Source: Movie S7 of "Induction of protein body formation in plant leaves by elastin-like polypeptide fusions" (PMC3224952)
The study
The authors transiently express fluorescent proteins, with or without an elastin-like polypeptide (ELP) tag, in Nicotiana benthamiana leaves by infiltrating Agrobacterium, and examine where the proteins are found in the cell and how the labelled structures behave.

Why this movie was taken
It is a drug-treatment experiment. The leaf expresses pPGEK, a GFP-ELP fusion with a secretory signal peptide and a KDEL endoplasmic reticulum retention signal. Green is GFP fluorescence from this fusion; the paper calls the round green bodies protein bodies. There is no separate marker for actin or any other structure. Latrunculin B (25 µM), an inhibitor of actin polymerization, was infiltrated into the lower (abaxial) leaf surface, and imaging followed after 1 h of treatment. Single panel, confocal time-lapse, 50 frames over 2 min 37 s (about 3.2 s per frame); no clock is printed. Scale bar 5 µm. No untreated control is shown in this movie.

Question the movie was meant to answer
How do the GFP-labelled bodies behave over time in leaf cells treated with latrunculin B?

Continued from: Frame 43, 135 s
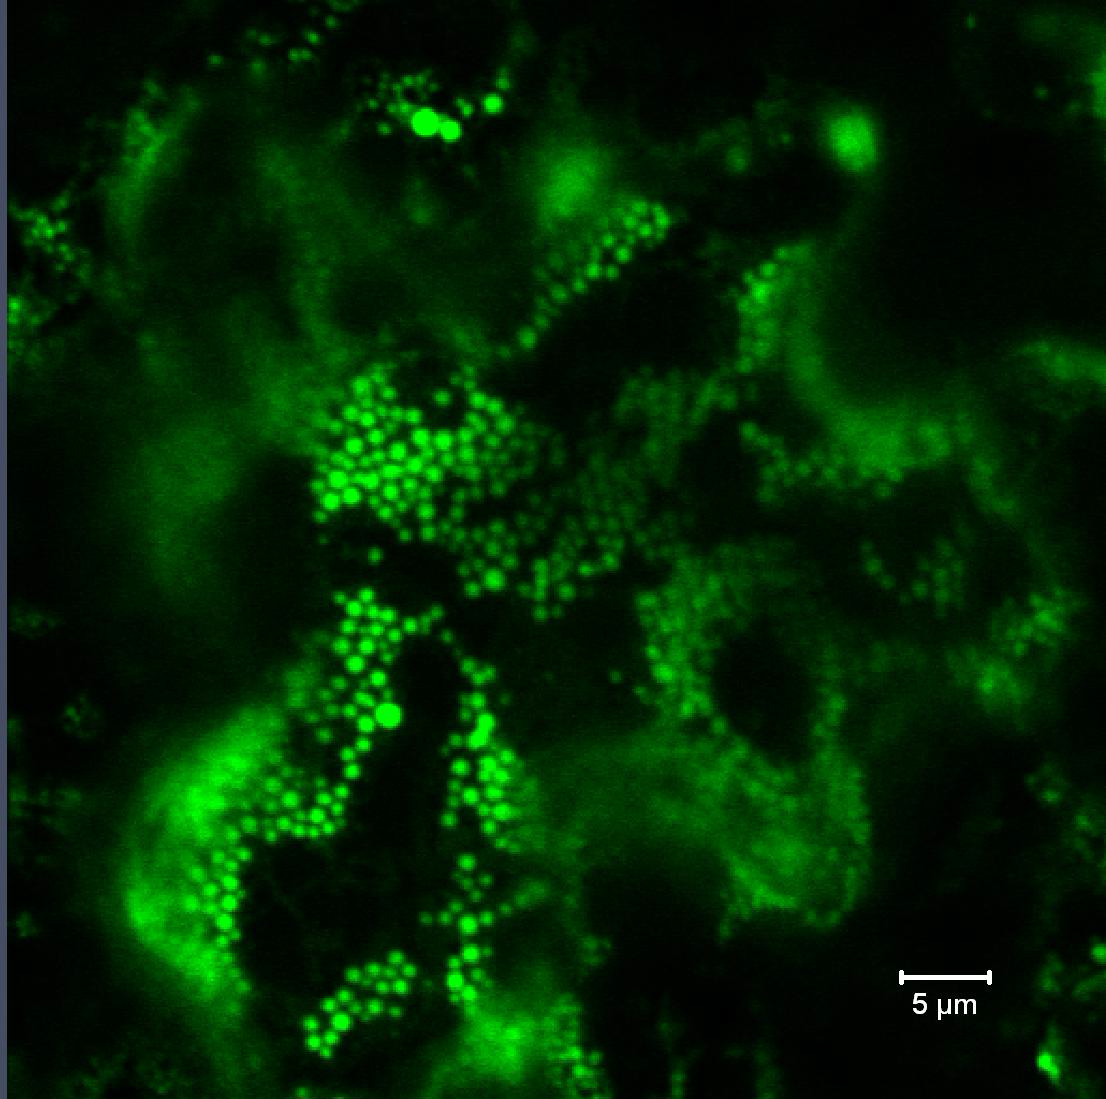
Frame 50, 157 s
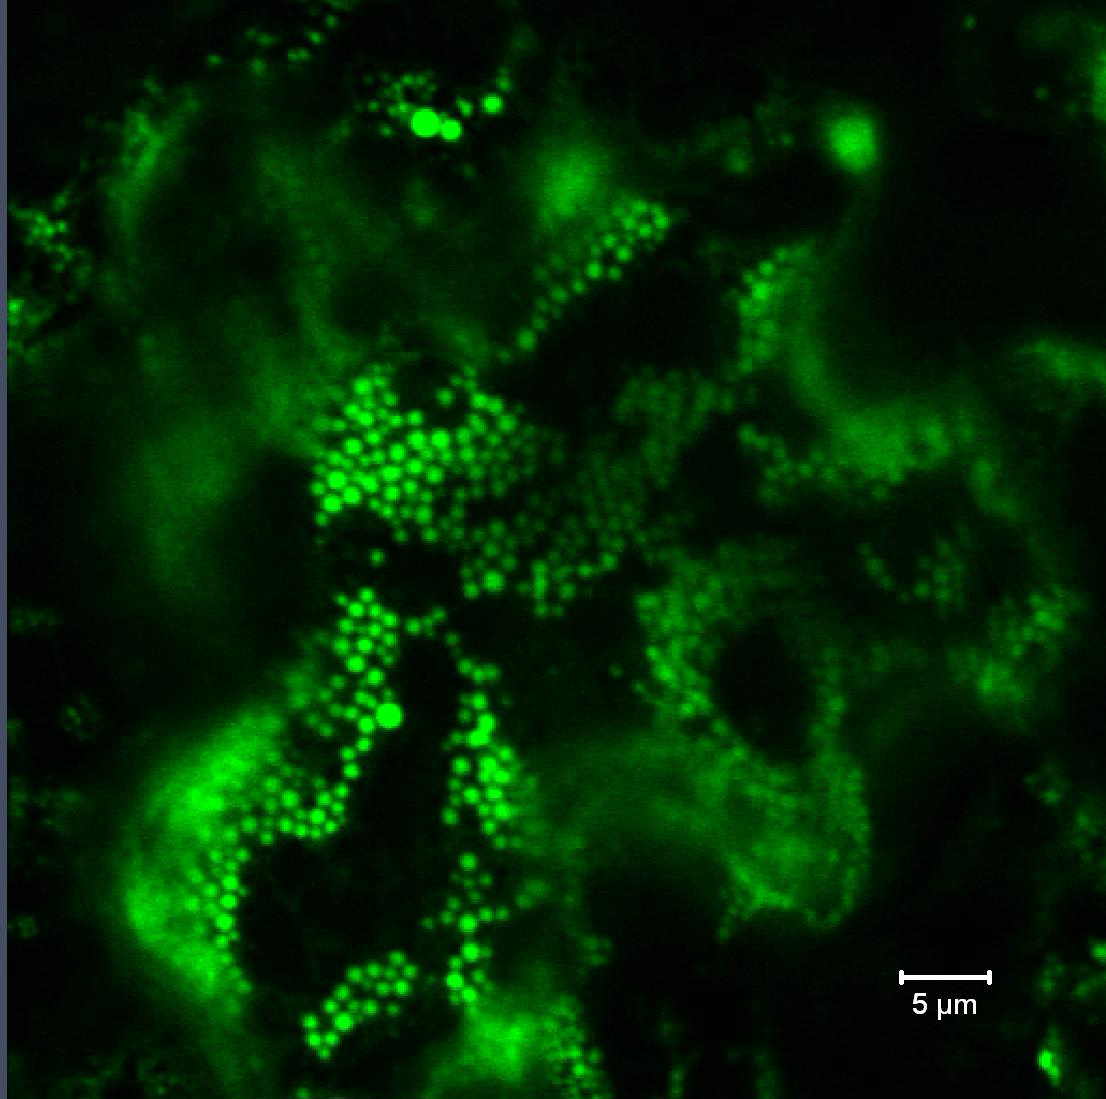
The protein bodies end the movie as they began it, without transport. Over these last 22 s the rafts and chains keep their members and order, and the lone body between the clusters shifts only about 0.1 µm. The small body at the top of the chain opposite the lower raft moves about 0.3 µm back away from that raft and ends within about 0.1 µm of where it started. Most bodies shift less than 0.1 µm in this time, so the reversal is real, and it suits confined motion on a loose tether better than a sustained pull.

Over 157 s, steady streaming at 1 µm per second, within the range of mean organelle speeds in this species (PMC4591342), would carry a body about 150 µm; the lone body has crept about 1 µm. The faint border around the GFP-poor space beyond the upper raft has crept 0.5 to 0.8 µm as a group since 67 s. The touching pair still has not fused. Loss of actin-myosin drive is the simplest explanation, probably with ER attachment and crowding suppressing the remaining passive motion. Proof needs untreated and solvent-treated cells, an actin marker, and ideally recovery after drug washout.

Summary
These leaf cells store the secreted, KDEL-retained GFP-ELP fusion in round protein bodies, mostly 0.5 to 1 µm across, probably condensed within ER membrane. In untreated leaf cells, myosins on actin filaments drive streaming that moves ER and organelles, and latrunculin B removes filaments by blocking polymerization.

After 1 h in the drug, the bodies make no directed runs from 0 to 157 s. Rafts and chains around GFP-poor spaces keep their members and order, and most in-focus bodies shift less than 0.1 µm in any 22 s. The lone body between two clusters is the clearest exception: it creeps mainly between 45 and 90 s, then slows, and ends about 1.1 µm from its start. A small body at the top of the chain opposite the lower raft shifts about 0.4 µm by 112 s, then returns almost to its start by 157 s. From about 67 s, faint bodies bordering a GFP-poor space beyond the upper raft shift 0.5 to 0.8 µm as a group. Lost actin-myosin drive is the simplest explanation, with crowding and ER attachment probably restraining passive motion. No fusion is evident.

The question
After latrunculin B, the GFP-labelled bodies stay almost stationary, with small local shifts, one slowly deforming border and no streaming. The movie answers this descriptive question clearly for the in-focus bodies: the 0, 45, 90, 112 and 157 s frames show the same rafts and chains. Hazy, out-of-focus bodies are harder to judge.

Whether the drug caused the arrest is answered only partly by this movie, which has no untreated or solvent control, pre-drug sequence, actin marker or washout. Other movies of the study help. In untreated cells (Movie S4), clusters stretch, split and rearrange by 1 µm or more over a similar number of frames, though the frame interval may differ. With a dominant-negative myosin XI-K tail (Movie S8), bodies are about as still as here. In untreated Movie S6, however, some clusters stay quiet while others reorganize, so one still field could be a naturally quiet one. The same drug dose and time also stopped bodies induced by a different tag, Zera (PMC4876836). Cell damage or energy depletion is still not excluded.

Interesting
1. Touching bodies stay separate throughout, most clearly the large pair beside the tiny bodies. Separate membranes are the likelier cause: when one spot of a large body is bleached in Movie S11, the whole body dims evenly while touching neighbours stay bright, so contents mix freely inside but not quickly across the contact. Slower exchange between ELP bodies does occur, apparently through the ER (PMC4876836). The persistence is clear; the cause in these smaller bodies is a guess. An ER-membrane marker and electron microscopy of contacts would test it.

2. Residual motion takes two forms: single loose bodies wander (about 1.1 µm at most), while the faint border of a GFP-poor space creeps as a group. Crowding or ER tethering may limit the first; slow relaxation of ER and cytoplasm may drive the second. Small motions of the ER itself persist in latrunculin B (PMC7094074). I am fairly sure of both motions, but a small focus change could exaggerate the second, and weak residual flow remains possible. Tracking bodies in three dimensions with ER labelled and energy depleted would test this.

3. Body size varies within clusters: a body near 1.4 µm borders a raft of much smaller ones, and the large pair lies among tiny bodies. Uneven growth, past fusion or different ages could explain this; ELP bodies do grow for days after infiltration (PMC5425386). The variation is clear; its origin is a guess, and optical sectioning affects apparent size. Three-dimensional imaging from early expression would test it.

